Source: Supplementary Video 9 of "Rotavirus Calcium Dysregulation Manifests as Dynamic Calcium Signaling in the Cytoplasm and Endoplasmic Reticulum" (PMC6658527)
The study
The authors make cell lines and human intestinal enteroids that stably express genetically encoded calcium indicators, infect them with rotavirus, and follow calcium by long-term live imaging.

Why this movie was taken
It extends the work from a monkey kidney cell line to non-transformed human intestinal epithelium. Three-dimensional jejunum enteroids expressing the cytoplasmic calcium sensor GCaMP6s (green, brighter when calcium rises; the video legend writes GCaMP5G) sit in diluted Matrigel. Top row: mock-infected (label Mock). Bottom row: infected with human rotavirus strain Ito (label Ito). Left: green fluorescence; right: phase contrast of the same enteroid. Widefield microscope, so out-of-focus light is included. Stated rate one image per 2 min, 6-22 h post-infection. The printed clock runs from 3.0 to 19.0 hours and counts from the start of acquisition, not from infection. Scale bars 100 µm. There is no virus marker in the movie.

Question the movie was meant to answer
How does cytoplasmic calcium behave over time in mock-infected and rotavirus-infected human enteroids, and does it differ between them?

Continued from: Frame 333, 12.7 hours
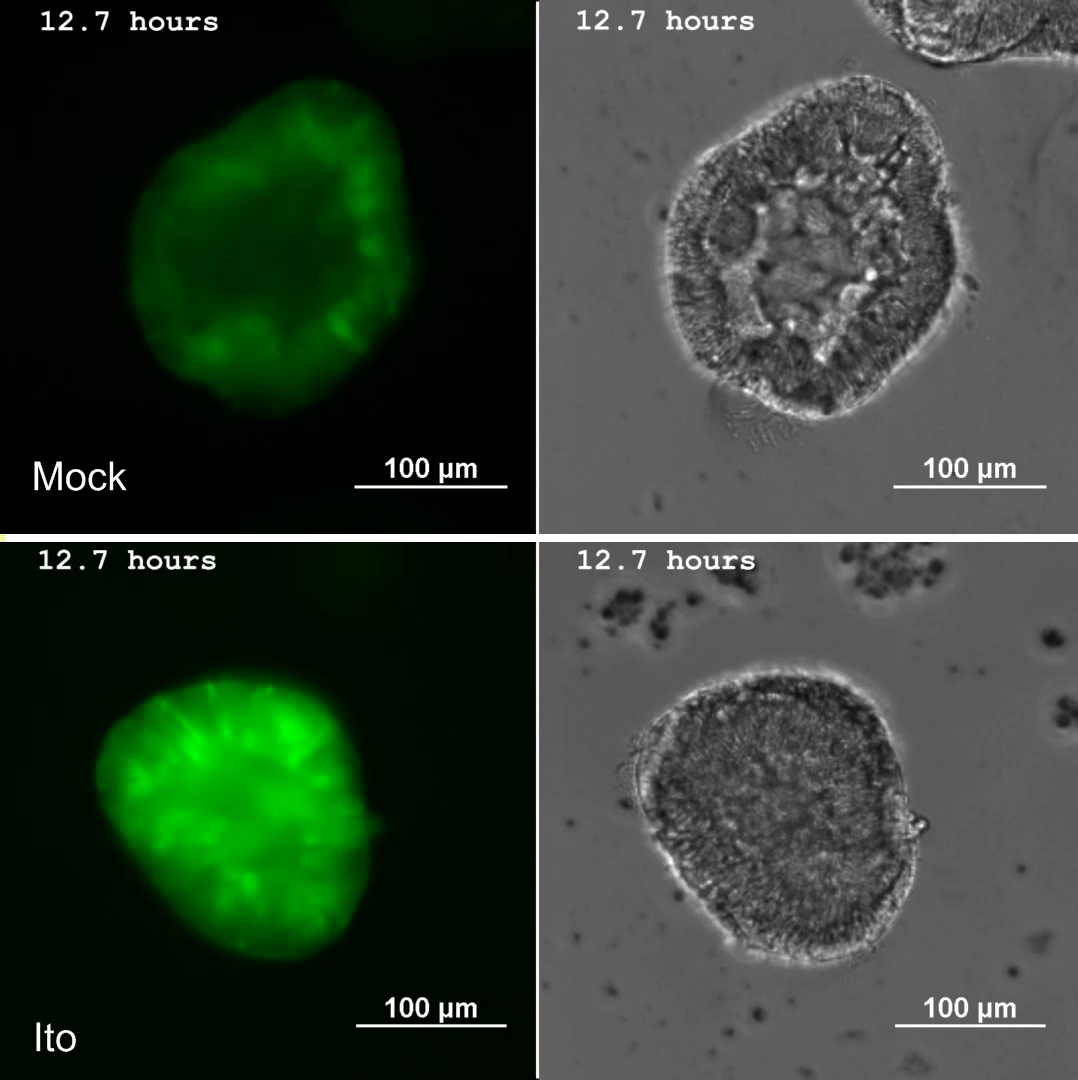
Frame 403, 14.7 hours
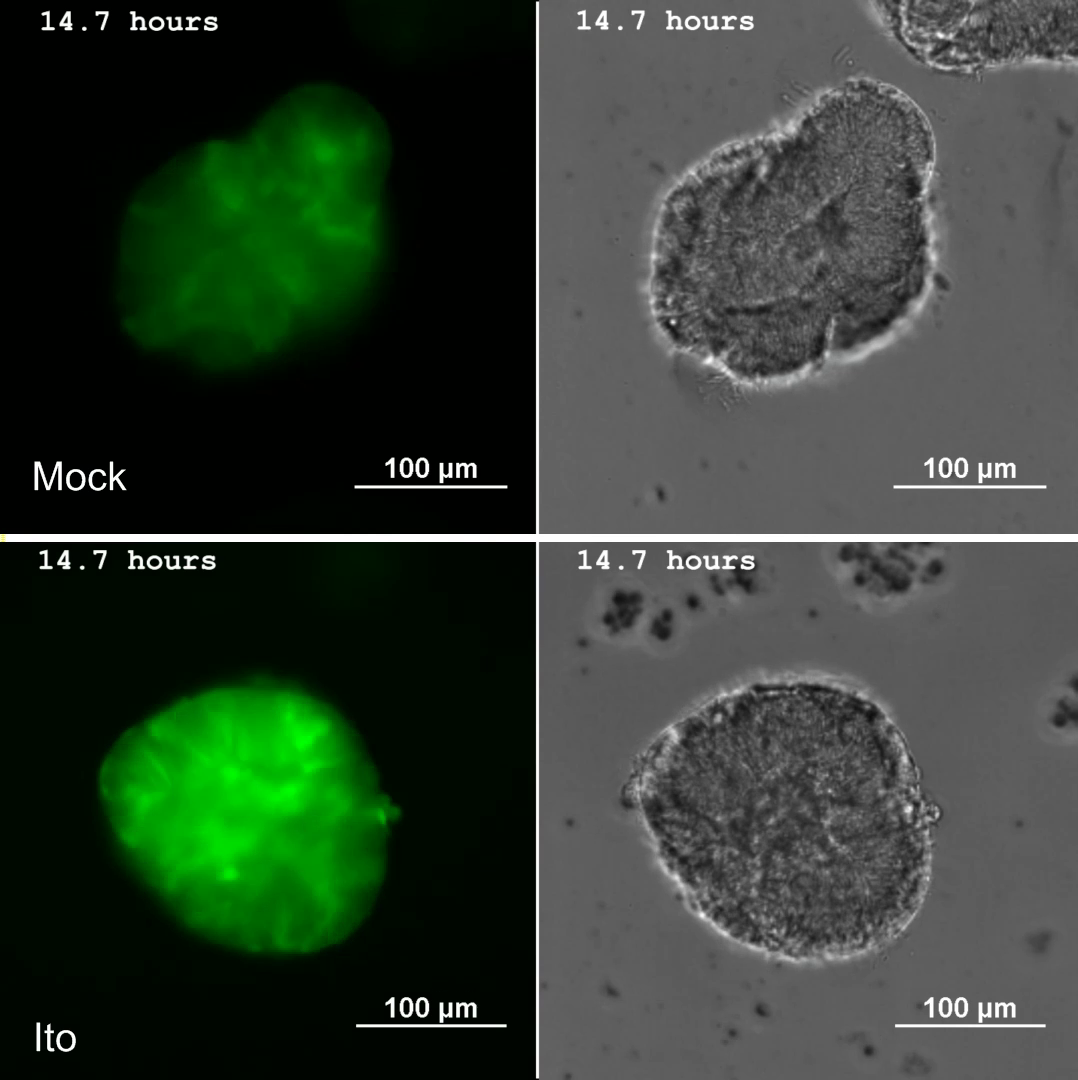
A calcium flare sweeps up a large part of the Ito epithelium at 14.0 hours: the right half, an area equivalent to about 115 µm across, doubles its GCaMP signal and saturates the image, then is back to baseline or slightly below it in the next, under two minutes later. Phase contrast shows no matching change, so cells across this territory rose and cleared calcium almost together, probably through a signal passed between neighbours. Between flares, single cells and small groups keep flashing.

The mock epithelium now closes its lumen too, about two hours after Ito, so collapse is a shared behaviour that differs here in timing. Its walls thicken and fold inward, leaving a narrow cleft by 14.1 hours and at most a small dark pocket by 14.7. An upper-right lobe becomes set off by an indentation. This is probably an epithelial sheet buckling as it loses luminal support; crypt-like budding is possible, but growth alone is unlikely to reshape it this fast.

Mock cells still signal briefly and locally, with no large flare. Even with collapsed walls, the mock enteroid stays much dimmer than Ito, so stacked tissue alone does not explain the difference, although sensor expression could.

The bodies on the right basal side of Ito grow but stay evenly dim. The bright spot beside them at 14.7 hours is a cell in the wall flashing for one image, so the bodies do not look calcium-loaded.

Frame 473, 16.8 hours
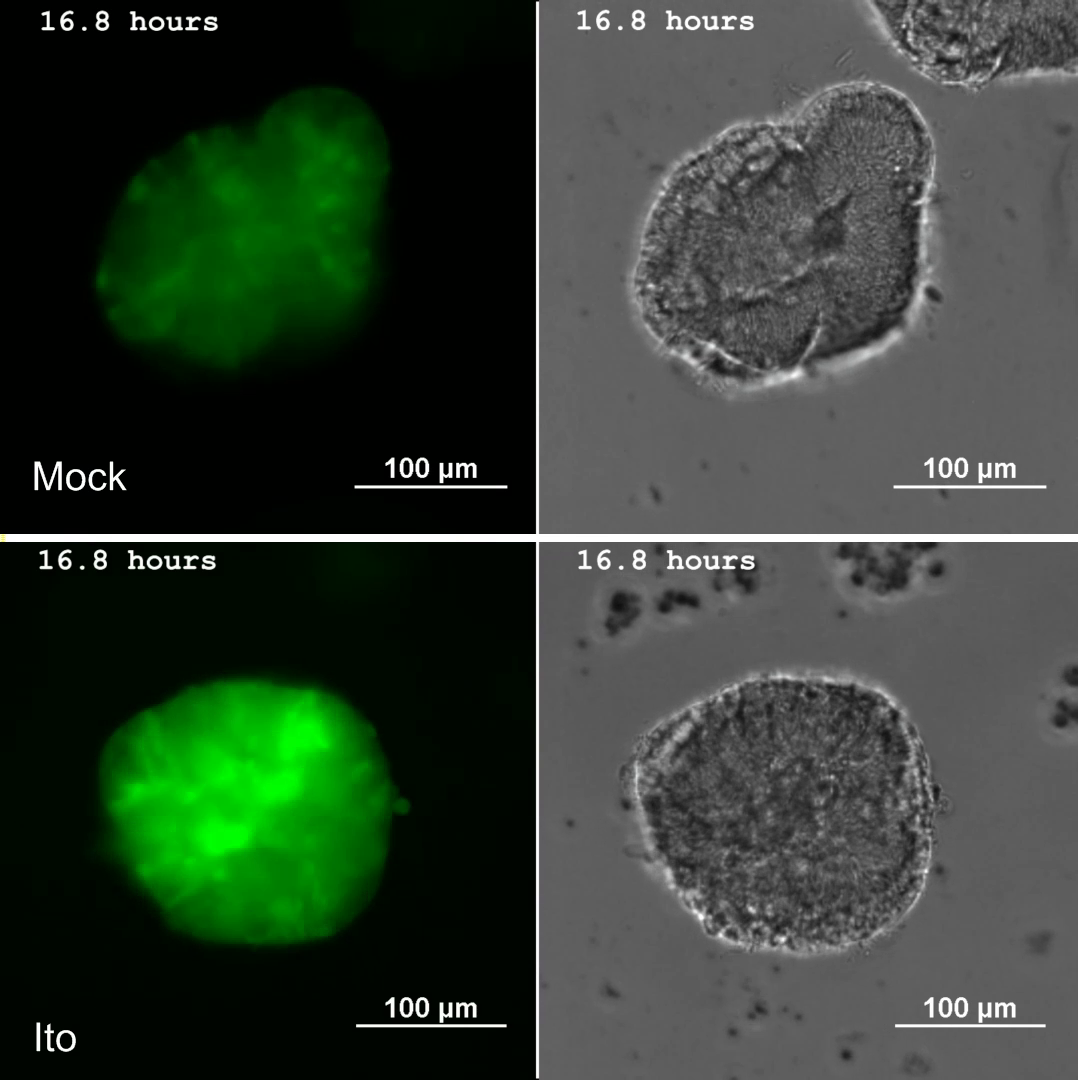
Collapse has largely run its course in the Ito enteroid, yet its cells keep raising and clearing calcium. Single cells and small groups flash around the epithelium, and larger territories flare twice: an upper-right one about 50 µm across at 14.9 hours and a lower-right one about 85 µm across at 15.8, each confined to a single image. Recovery within two minutes suggests that pumps still work in these cells, and retained GCaMP argues against widespread membrane rupture. Signal summed over the enteroid between flares creeps up by about a tenth while the mock's barely moves, so a slow rise in resting calcium is possible, as is sensor accumulation.

The larger body on the right basal side keeps its even, dim signal and grows to roughly 10 µm across, while a smaller neighbour becomes hard to see. It therefore behaves like an inert bleb or extruded cell, not one that flashes with the epithelium, and extrusion has not visibly escalated. The Ito outline rounds up slightly.

The mock epithelium widens slightly toward its left side, and its folds become more distinct. A small dark central pocket persists, probably residual lumen. The widening could be slight refilling or spreading of the wall. Its cells still flash singly and in small groups, without a territory-wide flare.

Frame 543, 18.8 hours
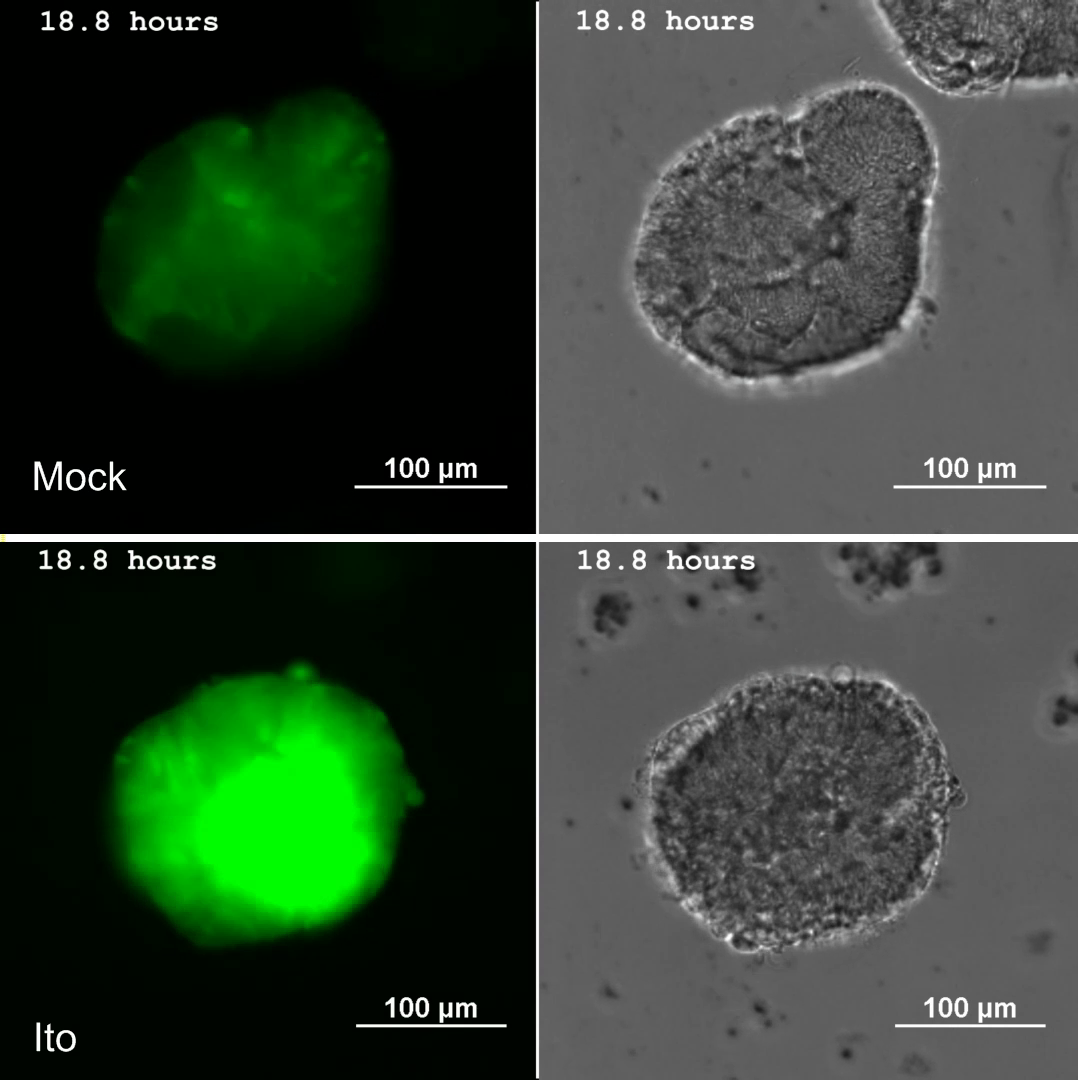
Territory-wide calcium flares have become frequent in the Ito epithelium: about fifteen in two hours, against two in the two hours before. Most span the equivalent of 50 to 105 µm across and raise GCaMP signal by 65 to 80%, and almost all are gone by the next image. Different territories fire in quick succession: the left and then the top at 17.1 hours, and the top, right and lower left within about seven minutes from 17.5. The same ones fire again, the left at 17.1, 17.8 and 18.5. At 18.8 an upper territory and then the one below it flare in consecutive images, which could be one advancing wave or two neighbouring bursts. Phase contrast shows no matching change in the tissue, and fast recovery argues against membrane rupture.

Such coordination suggests a signal passing between neighbours. In other work, rotavirus-infected cells release ADP, which acts on P2Y1 receptors to spread intercellular calcium waves, including in human jejunal enteroids [PMC7891116], and IP3 receptors supply the calcium release in a monkey cell line [PMC10790754]. Gap junctions are an alternative, and neither origin nor travelling front is resolved here.

A new GCaMP-bright body emerges from the Ito top near 17.7 hours, at the basal end of a slender cell that has just lit up, and persists, so it may be a bleb or an extruding cell. Mock cells still flash singly or in groups up to about 40 µm across, without a comparable flare.

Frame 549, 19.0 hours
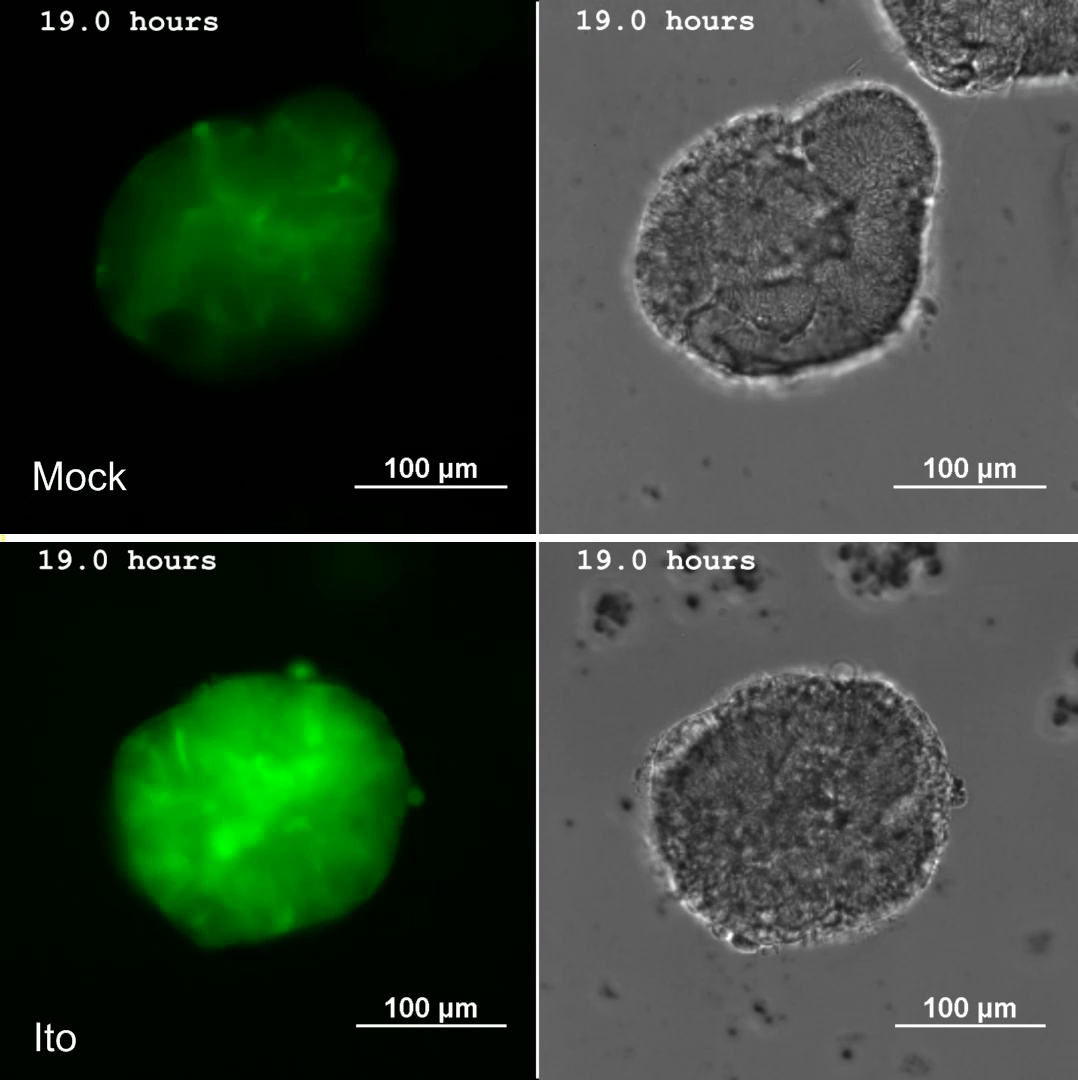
The same Ito territories are firing repeatedly, as brief multicellular calcium waves or near-synchronous bursts. The lower-right flare at 18.8 hours clears within about two minutes, a smaller central one comes and goes at 18.9, and near 19.0 the upper and central tissue flares over an area equivalent to nearly 100 µm across, then clears by the next image. That last territory overlaps by more than three quarters with the upper one that flared about ten minutes earlier, so its cells had recovered fast enough to fire again, and the repeated outline suggests a common source or a fixed set of responsive cells. Much of the lower-right tissue stays dim in the last flare, so it may be refractory or outside the signal's reach. Such rapid spread and clearance fits a diffusible signal such as ADP triggering ER release, followed by pump recovery, though each flare outruns the sampling and shows no origin.

Phase contrast shows no accompanying contraction or breakup, and both basal bodies persist. Mock cells flash only singly or in small groups. In this pair, infection is therefore associated with large, repeated, tissue-scale calcium flares, while small single-cell flashes are common to both enteroids. A slow rise in resting calcium beneath the Ito flares cannot be excluded.

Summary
Intestinal epithelial cells keep cytoplasmic calcium low with pumps, and release or entry through channels produces brief signals. In other work, rotavirus NSP4 leaks ER calcium, triggering further entry. Here both enteroids began as closed epithelia around distended lumens (3.0 h). In both, single cells and small groups flashed throughout, usually for one or two images, at similar rates and with similar changes relative to local brightness. Only Ito also showed flares of whole territories, equivalent to 50-115 µm across. They began at 7.6-7.9 h, recurred at 11.1-12.2 h, peaked in size at 14.0 h (signal doubled over half the enteroid), and became frequent from 16.8 h, about 16 in the last two hours or so. Nearly all cleared within about two minutes, and territories fired repeatedly. The largest mock group was about 40 µm. The Ito enteroid first swelled, by about 15% in cross-section by 7.5 h, then lost luminal volume, fastest after 9.7 h, and was a compact mass of tall cells by 12.7 h. The mock did not swell appreciably and collapsed about two hours later around a residual pocket. Most Ito cells stayed together and kept their sensor, though a few bodies protruded from the basal surface.

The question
In both enteroids cytoplasmic calcium fluctuates in brief transients. What differs in this pair is scale: Ito cells produce repeated multicellular flares that grow frequent late, and mock cells do not. The flares at 7.9, 11.1 and 12.0 h, before the Ito lumen closed, and at 14.0, 17.1-17.8 and 18.8-19.0 h, with phase contrast unchanged where it was checked, show this best. The generally brighter Ito tissue is weaker evidence, because sensor expression may differ, and through the collapse the summed signal stayed almost flat, as expected if sensor was merely packed together. After collapse it rose by about a quarter in Ito and a few percent in the mock, so a slow rise in resting calcium is possible. There is one enteroid per condition and no virus marker, so the movie cannot show which cells are infected or that NSP4 is responsible. At one image per two minutes, some flares and most wave fronts will have been missed.

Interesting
First, the Ito enteroid swells and then collapses, while the mock only collapses, later. Secretion could drive the swelling; in other work a wave-inducing NSP4 gives more organoid swelling [PMC11740935]. Leaky junctions, absorption or contraction could cause the collapse. I am sure of both movements, not of a role for infection. Compare many enteroids with and without illumination, add fluorescent dextran to test leakage, and try forskolin to refill the lumen.

Second, flares return to the same territories: the upper one at 18.8 h and near 19.0 overlaps by more than three quarters, about ten minutes apart, while neighbouring tissue stays dim. A fixed source cell, local receptor levels or refractoriness could explain this. ADP acting on P2Y1 carries such waves in infected enteroids in other work [PMC7891116]. I am confident of the flares, but unsure of their mechanism. Image every second or faster, and apply P2Y1 blockers, apyrase or gap-junction inhibitors.

Third, bodies carrying GCaMP appear on the basal side of the Ito epithelium from about 12.2 h, whereas normal shedding is apical, as one Ito cell did between 4.1 and 6 h. The first stays evenly dim; a later one emerges near 17.7 h at the end of a slender cell that has just lit up. They may be blebs, fragments or cells expelled the wrong way. I am moderately sure they are cellular. Stain for viral antigen, active caspase-3 and nuclei, and count them in mock controls.

